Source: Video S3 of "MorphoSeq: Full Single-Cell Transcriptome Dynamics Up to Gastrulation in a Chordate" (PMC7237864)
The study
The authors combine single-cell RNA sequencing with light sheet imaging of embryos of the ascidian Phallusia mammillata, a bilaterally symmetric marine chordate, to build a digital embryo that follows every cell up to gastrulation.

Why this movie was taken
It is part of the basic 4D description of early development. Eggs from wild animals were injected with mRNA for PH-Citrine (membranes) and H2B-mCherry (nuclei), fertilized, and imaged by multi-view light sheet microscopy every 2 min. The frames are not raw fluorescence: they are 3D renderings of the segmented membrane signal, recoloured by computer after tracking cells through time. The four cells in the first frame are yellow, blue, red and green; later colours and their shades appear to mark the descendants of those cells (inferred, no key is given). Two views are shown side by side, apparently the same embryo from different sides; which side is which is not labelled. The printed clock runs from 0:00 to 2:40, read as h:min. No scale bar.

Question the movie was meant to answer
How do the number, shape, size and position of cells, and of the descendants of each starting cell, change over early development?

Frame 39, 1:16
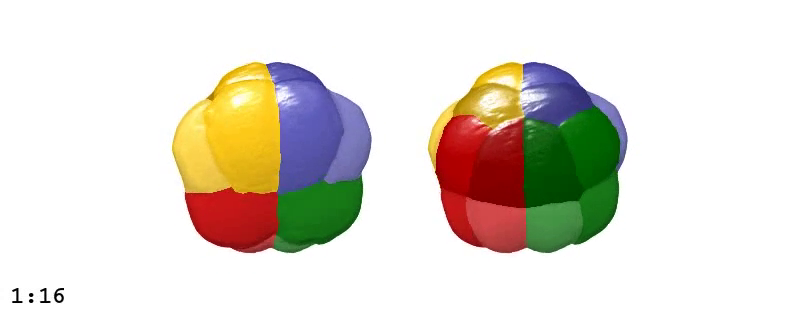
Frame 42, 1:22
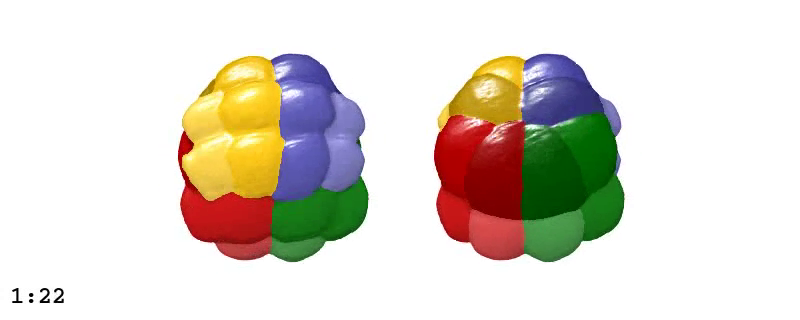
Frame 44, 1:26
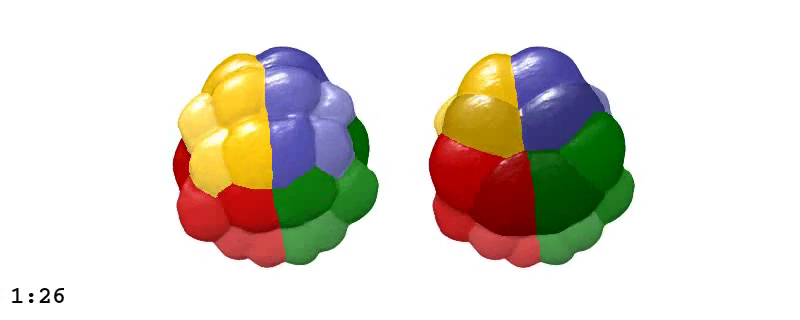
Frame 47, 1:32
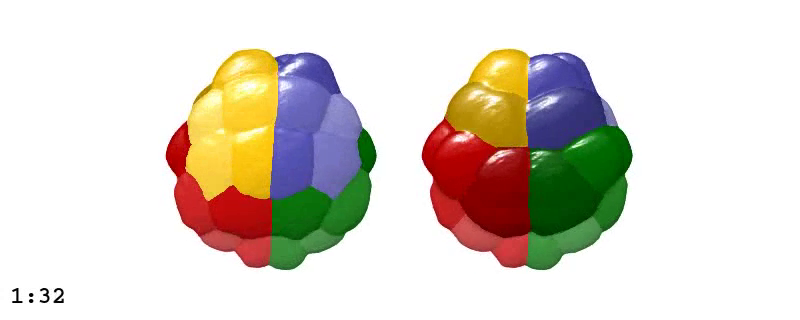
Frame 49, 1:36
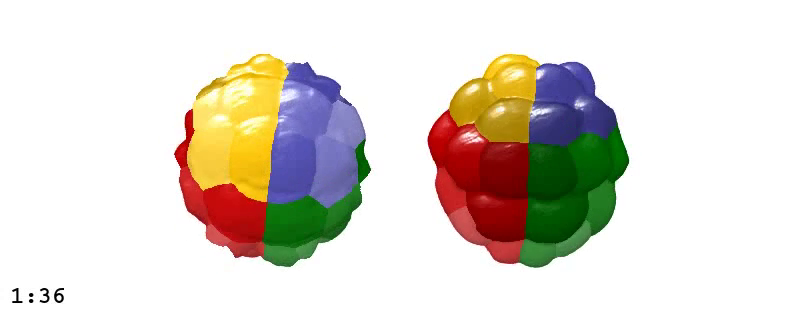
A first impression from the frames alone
Vegetal cells dome about 10 minutes before they furrow, while animal cells stay flat until furrowing begins. Seen: A-line cells begin to bulge about 1:08 and furrow at 1:20. They bulge again from about 1:50 and furrow from 2:00, and are domed without a furrow at 2:40. Animal cells are a flat sheet at 1:30 and two-lobed by 1:34, then smooth at 2:16 and lobed from 2:18. The contrast therefore recurs over two rounds in one embryo. Inference: long vegetal doming may not be only mitotic rounding. It may be a long pre-mitotic rise in vegetal cortical tension, or animal cells may round inward or sideways while their outer surface relaxes or is held flat by neighbours. From memory, apical relaxation during mitosis has been reported in ascidian ectoderm, which would fit. The notes used rounding as a shared mitotic sign and did not ask why only one half shows it early.

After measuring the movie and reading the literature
Sea-squirt cells bulge because they enter mitosis
In early sea-squirt embryos the lower-half cells bulge about ten minutes before they split while the upper half keeps a smoother outline, and footage showing nuclei suggests the bulge starts at about the time the nucleus breaks down, so this is mostly known mitotic rounding of unequal strength.

In the ascidian blastula the vegetal half divides before the animal half. The first reader saw vegetal cells dome about ten minutes before cutting, and animal cells stay flat until they cut. Not tested here, because these files do not allow it: tension, myosin, adhesion and curvature of single cells. S3 also lacks nuclei.

The vegetal half of the observation is real in 2 of 2 rounds. Cells bulge from about 1:08 and furrow at 1:20, then bulge from about 1:50 and furrow from 2:00, with shading and outline measures rising over the same minutes.

The animal half is right in degree but not as stated. At 1:26-1:30 animal faces are enlarged and gently cushioned, not flat. Yet they are smoother than vegetal cells before cutting. My first measure suggested strong animal doming; a colour control showed that was largely tint, and it was dropped.

The raw movie mmc3 shows one embryo from the side with chromosomes. In round five, 0 of 4 visible vegetal nuclei are condensed at frame 43, 2 at 44 and 4 at 45; lateral outline roughness goes from 0.95 at frame 42 to 1.8 at 45 and 2.4 at 48, before furrows at 50. In round six vegetal breakdown (67-70) precedes the rise (72-74). Animal nuclei break down at 52-54 and 80-82, but the animal outline stays smooth until furrows at 59-60 and 85. So vegetal bulging starts within about two frames of breakdown, in 2 of 2 rounds of one embryo. Against this, round-five roughness rises one frame before any counted nucleus looks condensed, and S3 doming lasts 10-12 minutes, so a 2-4 minute lead is possible. A long pre-mitotic rise in tension is not supported, though tension itself was not measured. The first reader's other idea, animal cells rounding while their outer face stays level, fits the shapes in both animal rounds; its mechanism is untested.

The nearest paper, PMC5319837, measured the same species: both halves round partially by apical expansion at prophase and metaphase, vegetal apical ratio is higher, and animal metaphase cells are less spherical. AFM work finds stiffening on approach to division in both halves. The source paper reports the apical-surface asymmetry and its dependence on calcium, but not this timing.

What is left is a small addition: in one raw embryo, animal cells in mitosis keep a shared smooth outline over two rounds while vegetal cells bulge separately. I judge the finding to be known mitotic rounding of unequal strength (probability 0.78).

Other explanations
(1) Long pre-mitotic rise in vegetal cortical tension. For: one-frame lead in round 5; AFM finds ROCK-linked vegetal stiffening outside division. Against: no lead in round 6, and the AFM interphase stiffening follows division or occurs at the 64-76-cell stage, while A6.1/B6.1 stiffen on approaching division as animal cells do (PMC7966737). Tension untested. 0.08.
(2) Vegetal mitosis is simply longer. For: sixth-round vegetal breakdown is staggered and may start earlier relative to furrows. Against: fifth-round animal interval is as long or longer (f52-54 to f59-60 against f44-45 to f50). 0.1 as a contributor.
(3) Animal outer faces broaden or are held level by neighbours in mitosis together. This is the first reader's second arm. For: smooth outline after breakdown in 2 of 2 animal rounds of mmc3; published apical expansion. Against: mechanism untested; embryo flattening (height/width 0.91 to 0.78, f52-57) is not specific, since it also falls (0.89 to 0.82) in vegetal mitosis. It complements the best explanation; 0.5 that it contributes.
(4) Rendering artefact. For: colour tint made a false animal rise, frame 49 is ragged, view orientation shifts at f43-44. Against: the contrast is in raw mmc3 too. 0.04.

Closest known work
Nearest: PMC5319837 (opened), same species: partial mitotic rounding by apical expansion at prophase and metaphase in both halves (6 animal and vegetal blastomeres averaged in Fig. 3B), vegetal apical ratio higher, animal sphericity lower, asynchronous rounding proposed to explain mirror-image shape changes. Left as new: only the time course of outer-outline bulging relative to furrowing. 
PMC7966737 (opened): AFM in ascidian embryos; stiffening on approach to division in both halves, mitotic rounding in animal cells, extra vegetal interphase stiffening. Measures stiffness, not curvature. 
PMC7237864 (source, opened): apical-surface asymmetry and cadherins. 
A report on apical relaxation in ascidian mitotic rounding, recalled from memory, was searched for, not found, and is not used.

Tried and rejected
S4 animal relief, which rose 1.7-2.4 to 3.3-3.7 before the fifth and 2.6 to 6.4 before the sixth furrow, seemed to show animal doming as strong as vegetal. Rejected: white-only pixels have no steady sixth-round climb (2.9, up to 4.6, back to 3.3-3.6, then 10.9 at furrowing) and the fifth-round rise coincides with a view change. Hull deficit per rendered view is not hemisphere-specific. Half-embryo roughness in mmc3 was contaminated on the animal half by vegetal lobes at f47-53, so polar and lateral arcs were used; the fifth-round animal arc still reads 1.6-2.1 at f47-54, and a stricter threshold gives 2.0-3.8 throughout f38-50, so round 6 is the cleaner test. mmc2 could not be split by hemisphere. Doming at 2:40 has no following furrow in the file.

